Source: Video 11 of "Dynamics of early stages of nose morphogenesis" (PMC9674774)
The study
The author films living chicken embryos by time-lapse microscopy to follow how the tissues of the head, especially the nose and eye regions, move and change shape in early development.

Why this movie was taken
It belongs to the series on the head around the end of neurulation, when the neural tube is closing. Early embryos were removed from the egg, rinsed and filmed ex ovo in a Petri dish. It is a single white-light view with no staining or fluorescence, so brightness reports no marker. The first frame has a black arrowhead labelled NP, most likely the notopore, the paper's name for the apex of neural tube closure. Scale bar 250 µm. No clock is printed. The supplement's captions for Videos 11 and 12 seem exchanged relative to the main text, so view, magnification and duration are unsure: semi-ventro-lateral, 10X, 2 h, or dorsal, 4X, 4.5 h.

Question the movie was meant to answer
How do the notopore, the brain vesicle and the eye region change, if at all, over this period, and is there any relation in time between them?

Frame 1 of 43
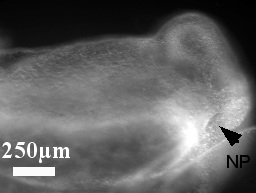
This is the head of a living chick embryo near the end of neurulation, when the neural folds have nearly finished joining into a tube. The neural wall is an epithelium around a lumen. In chick embryos generally, apical constriction and bending raise the folds, the surface ectoderm and neural edges fuse, and the last cranial opening shrinks. The forebrain walls bulge sideways as optic vesicles that later fold into cups. In other chick work both ends of the tube are open before about stage HH13, so the lumen probably holds little pressure, and the brain expands as both openings narrow and close (PMC7618324). The movie asks whether closure at the notopore, brain expansion and eye shaping are linked in time; pressurisation after sealing, tissue tension and independent growth are all possible.

At this moment the eye rudiment already stands out from the head as a rounded dome roughly 400 µm across at its base, with a darker centre that is probably the optic vesicle's cavity seen through its wall. The notopore lies at the rostral end, where a thin, curved dark edge indents granular tissue beside a rounded lip, so closure looks advanced, but one surface view cannot show whether a pore remains open. The long, paler tissue behind the eye is probably brain wall and head mesenchyme; the darker, bright-rimmed compartment alongside it is harder to assign in this uncertain view.

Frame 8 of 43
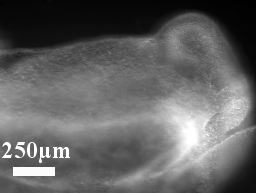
The head holds its shape here, but very little time has passed. The opening picture is held as a still, so this is the first new view of the embryo, probably only about 3 or 8 minutes later depending on which caption is right. The eye dome keeps its height, width and dark centre, the dark curved edge at the notopore keeps its position and curvature, and the caudal part of the brain flank sinks by no more than about 3 µm. With the arrowhead gone, a narrow cleft about 50 µm deep is visible between the rostral lip and the membrane-like fold beneath it, but the arrowhead hid part of this area before, so it cannot be called a new opening.

So short a step says little about whether the tissue is at mechanical balance. It rules out only a collapse, a sudden inflation or a rapid closure within minutes, and it cannot reveal whether the three regions are linked in time.

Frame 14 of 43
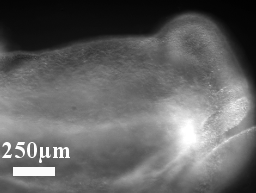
The head begins to move slowly, and the largest shift is at the caudal end of the brain flank rather than at the notopore. Over roughly 20 or 45 minutes, depending on the caption, the caudal flank sinks by about 15 µm, while the eye dome keeps its height, width and dark centre and the lip rises by no more than about 3 µm. The curved edge at the notopore becomes fainter, losing about a fifth of its contrast, but it keeps most of its curve and stays about 120 µm from the lower part of the lip. The neural and ectodermal edges are therefore not visibly drawn together. Fading could mean a shallower notch or simply a small change of focus or tilt.

The cleft between the lip and the membrane-like fold widens only slightly, by about 10 µm, so the two surfaces are just starting to separate. Beneath the head, the pale bands of the membrane spread into several diverging folds, probably wrinkles in a sheet whose tension is changing. The brain outline shows no clear inflation. The membrane and the caudal flank change first, with no eye response yet.

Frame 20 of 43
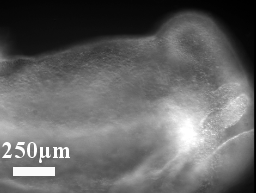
The head now starts to tilt as a whole, and the granular lip separates from the membrane-like fold beneath it. Over about 20 or 45 minutes the caudal flank sinks by roughly 25–35 µm and the eye dome rises by about 8 µm, so the flank and the eye both turn by about 2–3 degrees in the same sense. The lip lifts by about 15 µm while the fold drops by only about 5 µm, and the cleft at the lip's lower tip grows from roughly 65 to 90 µm. The head is therefore mainly lifting off a nearly stationary fold. Axial bending, tissue tension or settling of the unsupported embryo could drive this; a roll in depth remains possible.

A second, fainter rounded border on the eye side of the lip is easier to follow. The two could be opposing edges around the notopore, but that is a guess, and the distance between them does not change. The dark curved edge remains visible, keeps its curve and moves with the lip, so closure by approaching edges is not shown.

The flank does not clearly inflate. The eye's dark centre is slightly darker, but coupled eye shaping is still not shown.

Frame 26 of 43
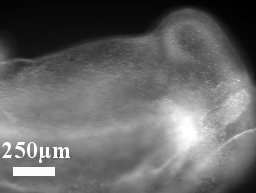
The rostral head continues to tilt away from the membrane-like fold beneath it, while the closing region itself changes little. Over about 20 or 45 minutes the eye dome and granular lip both rise by roughly 15–20 µm as the fold stays nearly still, and tissue of the caudal flank sinks by about 25 µm. The flank and eye turn together by another 2–3 degrees, while the lip moves without turning, so the head bends between eye and lip rather than tipping as one rigid block. The cleft at the lip's lower tip reaches about 105 µm. Tissue tension or settling of the unsupported head could produce this, perhaps helped by brain growth, but the flank shows no clear outward inflation.

At the presumed notopore, the labelled curved edge, the lip and the second border on its eye side rise together. The spacing between them stays constant to within a few micrometres, so edge approach or fusion is not shown.

The eye's dark centre begins to widen, from about 105 to 115 µm, and its pale inner rim stands out, which fits an optic vesicle wall beneath surface ectoderm. The dome itself is not wider, and tilt could alter this view, so shared motion is clearer than any timed coupling of closure and eye shaping.

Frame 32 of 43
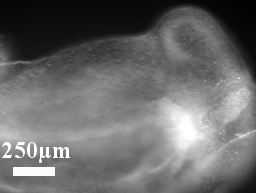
The rostral head continues to tilt slowly, and this motion explains more of what the frames show than local closure or growth does. Over about 20 or 45 minutes, depending on the caption, the eye dome shifts caudally by roughly 15 µm and rises about 10 µm, the granular lip rises about 10 µm, and the caudal flank sinks by 10–20 µm. The flank and the eye turn together by another 2–3 degrees, with the dense tissue between eye and lip staying almost still. Tissue tension or settling of the unsupported embryo could drive it.

The membrane-like fold now drops as well, by roughly 15 µm near the lip, so head and fold move apart from both sides and the cleft reaches about 135 µm. A small strand appears on the fold, probably a wrinkle.

The second border beside the lip looks fainter and more broken, but its distance from the lip does not shrink. The presumed edges are therefore not drawing together, and focus or tilt more likely explains the softer look.

The eye's dark centre becomes longer and wider, to nearly 130 µm across, and its inner rim clearer. Gradual optic vesicle shaping or the new viewing angle could do this. The brain flank does not clearly bulge outward, so inflation after sealing remains unsupported.

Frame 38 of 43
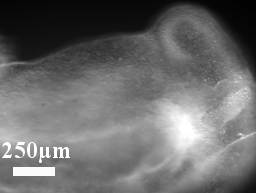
The tilt of the head slows, while the presumed notopore edges still do not come together. Over about 20 or 45 minutes, the eye dome moves caudally and rises by roughly 10 µm each and turns by about 1.5 degrees, and the caudal flank sinks by less than 10 µm. Surface texture on the flank moves with its outline, so the tissue itself is moving. Whatever drives the bending is probably running down or meeting resistance.

The second border beside the lip is again a clear arc, and its gap from the lip is unchanged, which supports focus or tilt as the reason it looked fainter. The labelled dark edge also keeps its distance from the lip, about 120 µm, although its contrast is now low. The lip rises only about 4 µm while the membrane-like fold drops by about 10–15 µm and its strand stands out more, so slackening or sinking of the fold now does most to widen the cleft, to about 155 µm.

The eye's pale inner rim curves more distinctly around its dark centre, which lengthens but hardly widens. This could reflect early bending of the optic vesicle wall or the changing view. The brain flank shows no clear inflation, so no timed link to closure emerges.

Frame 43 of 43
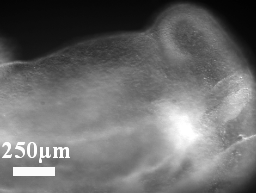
The tilt of the head has nearly run down, and the notopore region still shows no fusion. Over roughly 17 or 38 minutes, the caudal end of the brain flank almost stops sinking. The eye dome still rises and moves caudally by about 6 µm each and turns by about 1.5 degrees in the same sense as before, so the motion has slowed without reversing. The outline of the flank nearer the eye moves outward by about 5–10 µm while its caudal end holds still, so the flank becomes slightly more arched. Modest brain-vesicle expansion could do this, but so could the last of the bending.

The lip rises by only about 2 µm while the membrane-like fold drops by 15–20 µm, so the cleft widens to about 170 µm mainly because the fold falls away. The border on the eye side of the lip becomes a longer, clearer arc without narrowing of the gap, perhaps through focus. The eye keeps its dome, dark centre and curved inner rim, so completed cup folding is not shown.

Across the movie, slow head bending and separation from the fold are better supported than notopore closure, brain expansion or a timed link with eye shaping. Slower or deeper changes remain possible.

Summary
A chick brain forms as neural folds fuse into an epithelial tube. Once both ends close, its lumen can hold fluid pressure (PMC7618324), while the forebrain walls evaginate as optic vesicles that later fold into cups. Here the eye dome and the presumed notopore edges were already present at frame 1.

The head changed slowly, mostly by reorienting. The opening picture is held until frame 7, so if the 37 distinct images span the whole 120 or 270 min, frame 14 falls at about 23 or 53 min. Between frames 8 and 43 the brain flank and eye turned together by roughly 10 degrees, fastest between frames 14 and 32 and slowing afterwards. The eye dome moved roughly 50 µm caudally and 50 µm outward, while the caudal flank sank by nearly 80 µm. The lip moved without turning, so the head bent rather than tipping as a rigid block. The cleft between the lip's lower tip and the membrane-like fold grew from about 55 µm at frame 8 to 170 µm, first because the lip rose and later because the fold dropped. The cause, perhaps tissue tension, growth or settling ex ovo, is not shown.

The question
The movie answers this only partly. The labelled notopore edge fades steadily, losing more than half its contrast, but it stays about 120 µm from the lower lip throughout. The lip and the border on its eye side also do not approach (frames 14, 26, 43), so closure is not shown. The eye remains a dome, while its dark centre lengthens and widens and its inner rim sharpens, from about frame 20 onward. The flank becomes more arched ahead of a deeper caudal dip, which permits modest vesicle expansion but does not establish it, because tilt could do the same. The eye and flank changes overlap with the tilt, and no closure event marks a before and after, so no coupling or causal link is demonstrated.

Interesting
1. The dark eye centre widens from about 100 to 135 µm, elongates toward the rostral end and gains a curved pale rim (frames 8, 26, 43), while the distance between the eye's caudal rim and its rostral wall hardly changes. The optic vesicle cavity may be opening before cup folding, or its wall thinning. Confidence is moderate for the changed appearance and low for the cause. Optical sectioning with membrane-labelled cells would separate wall bending from a changing view.

2. The brain flank's arch roughly doubles in height, from about 15 to 30 µm, as the caudal dip deepens (frames 8, 32, 43). This could mark vesicle expansion against a constriction, or axial bending. Confidence is moderate for the outline and low for expansion. Measuring lumen volume in 3D, then draining the lumen through a fine needle, would test the role of pressure.

3. The rostral head separates from the membrane-like fold (frames 14, 26, 43). The fold may have tethered the head, so its release could permit tilting. Confidence is high for the separation in projection and low for tethering. Cutting the fold and tracking recoil, with side-view imaging, would test this.

